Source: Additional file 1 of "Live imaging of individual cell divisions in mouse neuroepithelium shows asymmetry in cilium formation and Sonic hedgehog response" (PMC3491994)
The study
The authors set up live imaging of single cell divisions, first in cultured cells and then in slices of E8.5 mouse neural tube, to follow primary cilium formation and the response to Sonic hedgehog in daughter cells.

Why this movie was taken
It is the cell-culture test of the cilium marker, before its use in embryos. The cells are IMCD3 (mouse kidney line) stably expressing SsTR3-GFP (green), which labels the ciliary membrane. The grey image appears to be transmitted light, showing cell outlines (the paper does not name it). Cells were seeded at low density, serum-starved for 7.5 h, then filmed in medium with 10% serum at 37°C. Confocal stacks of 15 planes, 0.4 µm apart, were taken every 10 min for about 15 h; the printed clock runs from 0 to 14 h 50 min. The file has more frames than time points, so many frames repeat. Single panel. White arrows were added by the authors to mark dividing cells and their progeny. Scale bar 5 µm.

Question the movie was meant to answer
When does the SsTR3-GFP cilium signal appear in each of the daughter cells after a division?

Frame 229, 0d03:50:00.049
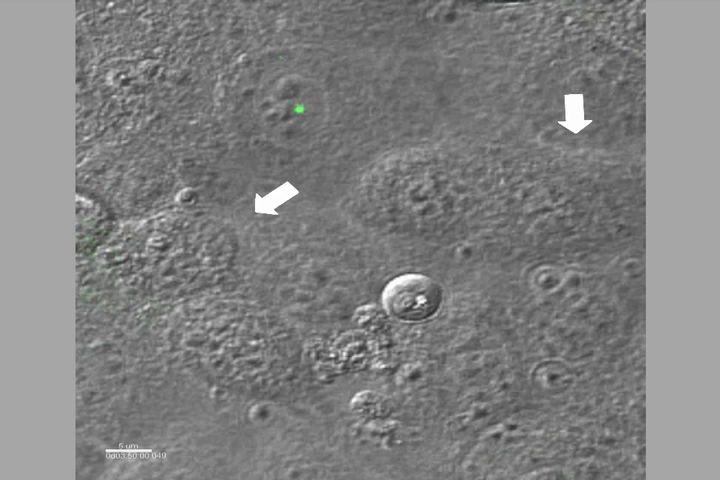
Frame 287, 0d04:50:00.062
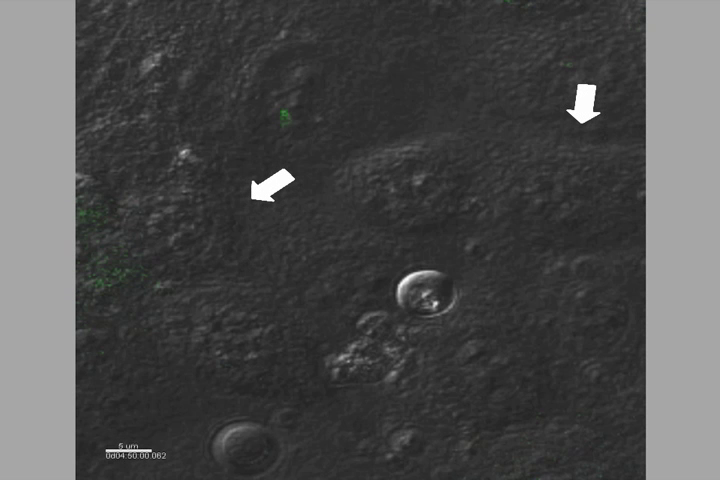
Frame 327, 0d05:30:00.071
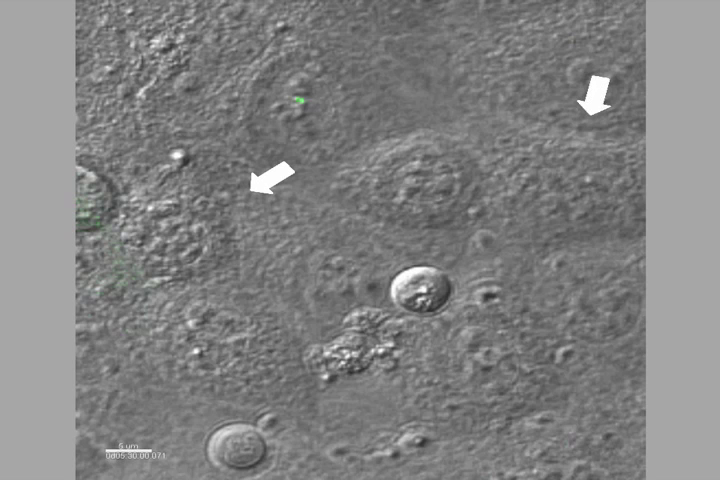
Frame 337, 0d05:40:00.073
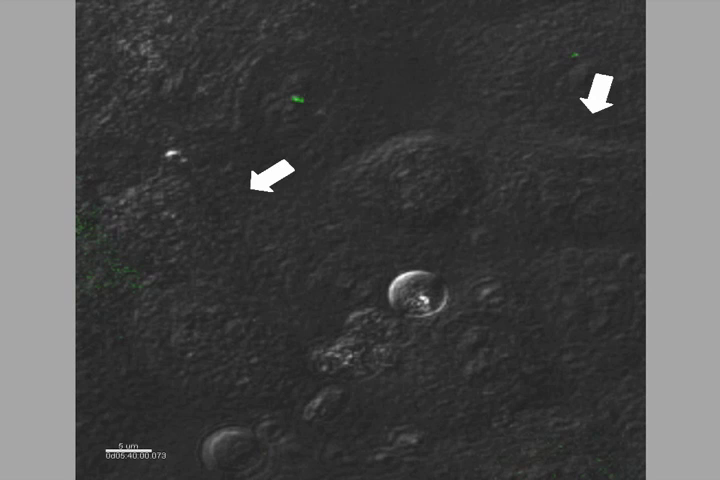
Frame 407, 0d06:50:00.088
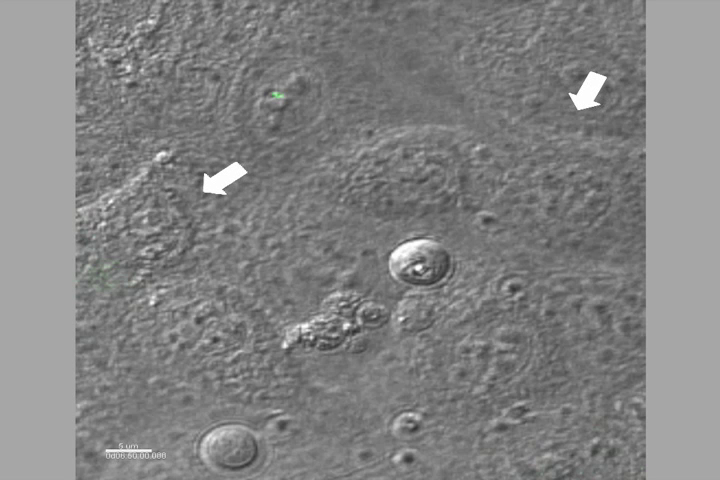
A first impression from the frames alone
The lasting new cilium signals are all next to recently divided cells. Several flat cells with clear nuclei, such as the one between the pairs and the one beyond the lower daughter, show no convincing compact SsTR3-GFP signal in the sampled frames and do not visibly divide. The three compact signals at the end all lie near daughters. Inference: passage through mitosis into G1 may open a window for ciliation or receptor loading that undivided cells in serum lack. These cells may instead be in S or G2, express too little reporter or carry cilia outside the 6 µm stack. The intermittent spot beyond the first pair is a possible transient exception.

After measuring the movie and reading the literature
New cilium signals lie mainly in divided cells
In one small field of kidney cells, three of four newborn daughter cells gained a lasting cilium signal and none of five undivided, initially unlabelled cells clearly did, but one of those five showed a weak on-and-off spot for five hours and the display hides faint signals, so this does not show that division is needed.

A cell normally loses its primary cilium before dividing, and the daughters build new ones. The first reader noticed that the lasting new cilium signals lie near daughters, and proposed that mitosis opens a window that undivided cells lack. The tests that would decide this, gain rates over many fields with a reporter-level readout, a cell-cycle marker and ARL13B staining, cannot be run on this file.

The contrast itself is partly there. Over 90 distinct time points I followed ten cells by hand. Three of four daughters gained a recurring compact signal from 10:30 on (21, 11 and 12 of 27 time points); the fourth stayed at zero to 13:10. None of five undivided cells that began without a spot gained a lasting one. The contrast survives most changes of cut-off and window size.

Three observations go against it. An undivided cell carries the brightest early spot from the first frame, and it fades over ten hours. A second undivided cell, upper right, has a weak spot that recurs from 2:50 to 7:50, reaching 46 grey levels; it may be a cilium gained without division. And a compact signal sits on a rounded, dead-looking body in 12 of the last 15 time points, so not every green spot is a cilium.

The blanks are weak evidence. Between 94 and 99.8% of pixels carry no green. Figure 2 shows a spot in the upper-left daughter at 8:20 and 9:50 that I could not find in the movie even at strong gain. The figure may be processed differently, but the movie cannot be trusted to show faint cilia. The daughters also had almost no membrane green before their spots appeared, so a blank cell may still carry the reporter.

Counted by division, two of two against none of five gives p = 0.048; if the upper-right cell counts, p = 0.14. The authors chose the field and I chose the test afterwards. In their own table 12 of 27 divisions gave no cilium, and nine 'single cells' had one, without the number that did not. The other two movies opened cannot test it.

The general link is known. The nearest paper I opened shows cilia forming after mitosis in cycling 3T3 cells, from early G1 to mid S/G2/M, with one sister leading. In IMCD3 cells with this reporter, about 30% are ciliated in serum, so several blank undivided cells are expected.

Seen: spots, divisions and counts in one field. Inferred: that the spots are cilia of the cells beside them. Untested: cause. I read this as ordinary re-ciliation of daughters in a selected field; a division-only window is neither shown nor excluded.

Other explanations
1) Mitosis opens a ciliation window (about 10%). For: 3 of 4 daughters against 0 of 5. Against: the upper-right undivided cell; 12 of the paper's 27 IMCD3 divisions gave no cilium, so division is not sufficient; initiation as late as S/G2 in 3T3 cells.
2) Low reporter in undivided cells (about 50% as a contributor, not exclusive). For: cells differ in membrane green; three undivided cells have a mean of 0.00. Against as a test: the future ciliated daughters also read close to zero beforehand (upper-right and lower-left 0.00, upper-left 0.03).
3) Display hides weak cilia (about 40% that it hides at least one undivided cilium). For: 94-99.8% of pixels carry no green; Figure 2F-G shows a spot inside the upper-left daughter at 08:20 and 09:50, but the movie shows none inside that nucleus at those times, even with strong gain (2 grey levels in the cell window). The only nearby green is the scattered membrane signal to its left (peaks 13.7 and 7.9). At 13:30 the spot is clear in the figure and only 12 in the movie. Against: the figure may use other planes, scaling or clock labels; raw data are not available.
4) Bleaching or serum-driven loss (contributes). For: the upper-left cilium and left membrane green both fade. Against: a daughter reaches 123 at 14:20, so strong new signals are visible late.
5) Cilia outside the 6 um stack: not testable.

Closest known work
Nearest: PMC6251972 (opened). Arl13b-Fucci live imaging of cycling NIH 3T3 cells; cilia form after mitosis from early G1 to mid S/G2/M (mean 948 min), with leading and lagging sisters. Same: ciliation after division in unsynchronised cells. Differs: cell line, marker, and it has the cell-cycle reporter. 
PMC6699714 (opened): IMCD3-SSTR3::GFP; 60% of starved cells ciliated, 30% after 6 h serum; some axonemes lack SSTR3::GFP. Same reporter and parent line; studies loss, not gain.
PMC4393111 (opened): GSK3beta-Dzip1-Rab8 in ciliogenesis after mitosis; no divided-undivided comparison in the passages read.
PMC3781298 (abstract only): review of suppressed ciliation in proliferating cells.
Left as new: only an uncontrolled comparison of four daughters with five undivided cells in one field.

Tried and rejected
Whole-field drift registration gave weak correlations (0.15-0.46), so cell windows were set by hand at several times and interpolated; they overlap neighbours and miss some daughter spots. Cut-off and window size were varied: the contrast held except at a cut-off of 6, where one undivided cell with scattered membrane green scores 13/27. Low-level green in that cell was rejected as a cilium because it is scattered. Reporter level per cell could not be measured because the display is clipped. A direct match of Figure 2F-G to the movie did not recover the figure's spots.

